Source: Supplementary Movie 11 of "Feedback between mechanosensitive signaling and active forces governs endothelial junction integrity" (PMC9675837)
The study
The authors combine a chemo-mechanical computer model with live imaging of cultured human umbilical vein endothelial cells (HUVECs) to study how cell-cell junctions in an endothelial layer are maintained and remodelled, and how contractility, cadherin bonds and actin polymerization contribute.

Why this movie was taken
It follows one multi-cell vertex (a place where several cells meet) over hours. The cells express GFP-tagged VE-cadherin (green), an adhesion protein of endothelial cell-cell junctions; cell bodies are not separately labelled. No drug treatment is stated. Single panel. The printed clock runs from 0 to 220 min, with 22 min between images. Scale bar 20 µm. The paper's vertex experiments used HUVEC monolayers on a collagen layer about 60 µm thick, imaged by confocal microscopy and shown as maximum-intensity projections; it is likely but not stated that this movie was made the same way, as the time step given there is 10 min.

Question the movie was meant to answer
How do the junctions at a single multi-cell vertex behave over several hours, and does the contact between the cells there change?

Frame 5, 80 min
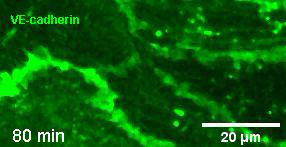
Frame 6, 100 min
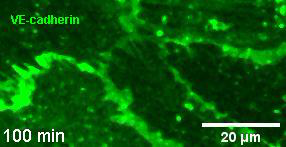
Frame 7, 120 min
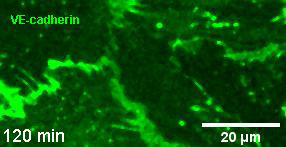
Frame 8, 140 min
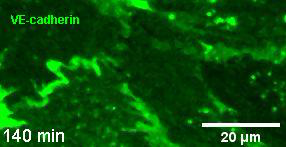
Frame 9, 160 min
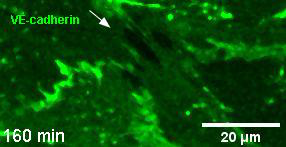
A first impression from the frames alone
VE-cadherin spikes on two successive junctions point the same way, like polarized cadherin fingers of a collective movement. Seen: at 100-120 min the far-side border carries spikes that point up-left, out of the left cell and over the upper-left cell; the longest are thin, parallel and up to about 6 µm. At 120-140 min the lower-left junction carries thinner spikes on its left side, pointing left or up-left into the left cell. The spikes are therefore one-sided and point roughly the same way at both ends of one cell. Over the same period the left cell's blunt end advances toward the vertex (100-120 min) and its far-side zigzag shifts the same way. Established: HUVECs migrating collectively form polarized VE-cadherin fingers that extend from the rear of a leading cell and are engulfed by the follower. Inference: the lower cell leads, the left cell follows and the upper-left cell follows that, so part of the vertex remodelling may be local collective flow rather than isolated bond failure. The earlier notes treated the spikes as retraction fibres or tension on each junction separately.

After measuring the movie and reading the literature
Junction spikes point one way at two borders
On two borders of one blood-vessel lining cell, thin VE-cadherin spikes point roughly the same way, against the direction in which both borders shift, which resembles the known 'cadherin fingers'; whether a neighbour wraps them was not testable with one label.

What cannot be tested comes first. Calling these spikes cadherin fingers needs to know which cell owns each spike, whether its neighbour wraps it, and how the cells move. This file has one label, no nuclei and 20-min steps.

The spikes themselves are real. On 2 of 2 named borders of one cell, at one vertex, thin VE-cadherin spikes point roughly up-left or left: out over the upper-left cell on the far side at 100-120 min, and into the left cell on the lower border at 120-140 min. A side-by-side measure agrees in sign for frames 6-10 at moderate thresholds, but is near zero on the lower border at 100-120 min and changes sign in some frames at strict thresholds.

Both borders shift the other way over 100-140 min: the lower border moves right by about 4.5 µm, the far side inward by 2.9 then 1.0 µm. A junction above does not follow, though nothing in the field is fixed. Across the whole movie the link is uneven. Spikes oppose the preceding shift in 7-9 of 9 intervals on the lower border but only 6-7 of 10 on the far side, most rank correlations are not significant, and the following shift fits about as well. So 'pointing against the motion' holds for this window; 'trailing' as a rule does not.

Bare retraction fibres are less likely but not excluded. The flanks of the spike bundles are as bright as cell bodies, whereas voids at 160 min read 12-23 grey; yet blur could conceal narrow voids between closely spaced spikes. Movie 1 shows similar spikes bridging real gaps beside a retreating actin edge. Spikes of similar form occur in 3 of 4 movies opened; Movie 3 is mixed. An earlier argument, that tips stay where the junction used to be, failed its control: 64% of random points pass.

The source paper uses this movie only as an example of repeated gap formation and leaves asymmetric junctions out of its vertex model. The structure is known: PMC13404086, which I opened, describes VE-cadherin fingers running from leader into follower cells and shows their engulfment. What is new here is only the setting.

I read the spikes as a likely further example of cadherin fingers, about 50%, with separately tensed junctions the main rival. The three-cell leader-follower chain is inference. Two-colour mosaic membranes with nuclei, imaged every 1-2 min, would decide it: spikes wrapped by the cell behind on both borders would confirm, unwrapped spikes or no relation to cell velocity would refute.

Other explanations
1. Tension-aligned focal adherens junctions, each border pulled separately, no collective flow: about 30%. For: same shape, a gap opens at 160 min, far-side motion link near chance. Against: similar direction and similar shift at both borders at 100-140 min.
2. Retraction fibres or bridges over narrow gaps: about 15%. For: Movie 1 shows near-identical spikes crossing real gaps while the actin-rich edge retreats (red edge x=154 to 110 px at y=200, frames 16-61); blur could hide narrow voids between spikes here. Against: flanks at cell level, no resolvable void at 100-140 min.
3. Imaging, compression or threshold effect creating the asymmetry: about 5%. For: sign depends on threshold in some frames. Against: oblique spikes seen in several frames.
Drift of stage or gel is a separate risk to the motion part (no fiducial; block-match ncc 0.4-0.8).

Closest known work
PMC13404086 (opened, passages only) is nearest: leader-rear pulling and follower-front protrusion induce tubular VE-cadherin junctions extending from leader into follower (cadherin fingers), engulfed by the follower in FIB-SEM. Same: shape, one-sidedness, endothelial sheet. Differs: engulfment and cell identity shown there, not here.
PMC4947187 (opened, passages): focal adherens junctions move toward the cell that pulls away and have a trailing end, HUVEC. Differs: single junctions with pacsin2.
PMC8110786 (opened, passages): asymmetric junctions between leader and follower HUVECs.
Hayer et al. 2016 could not be opened; known only as cited in checks.
Left as new: only the setting, two borders of one cell beside a vertex that later ruptures.

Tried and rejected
Tip persistence: 2 of 2 far-side tips met the criterion but chance is 64%, lower-border 120-min tips at 1.9-2.1 µm; withdrawn. Between-spike brightness as proof of no void: weakened by blur simulation; flanks kept. Far-side trailing test: 6-7 of 10, against the reading. Timing: preceding and following shifts fit about equally, 7-9 and 6-7 of 9. Normal-displacement estimate biased to zero. Whole-frame registration and upper-right block matching could not separate drift. Polarity switch: weak, see novel case.

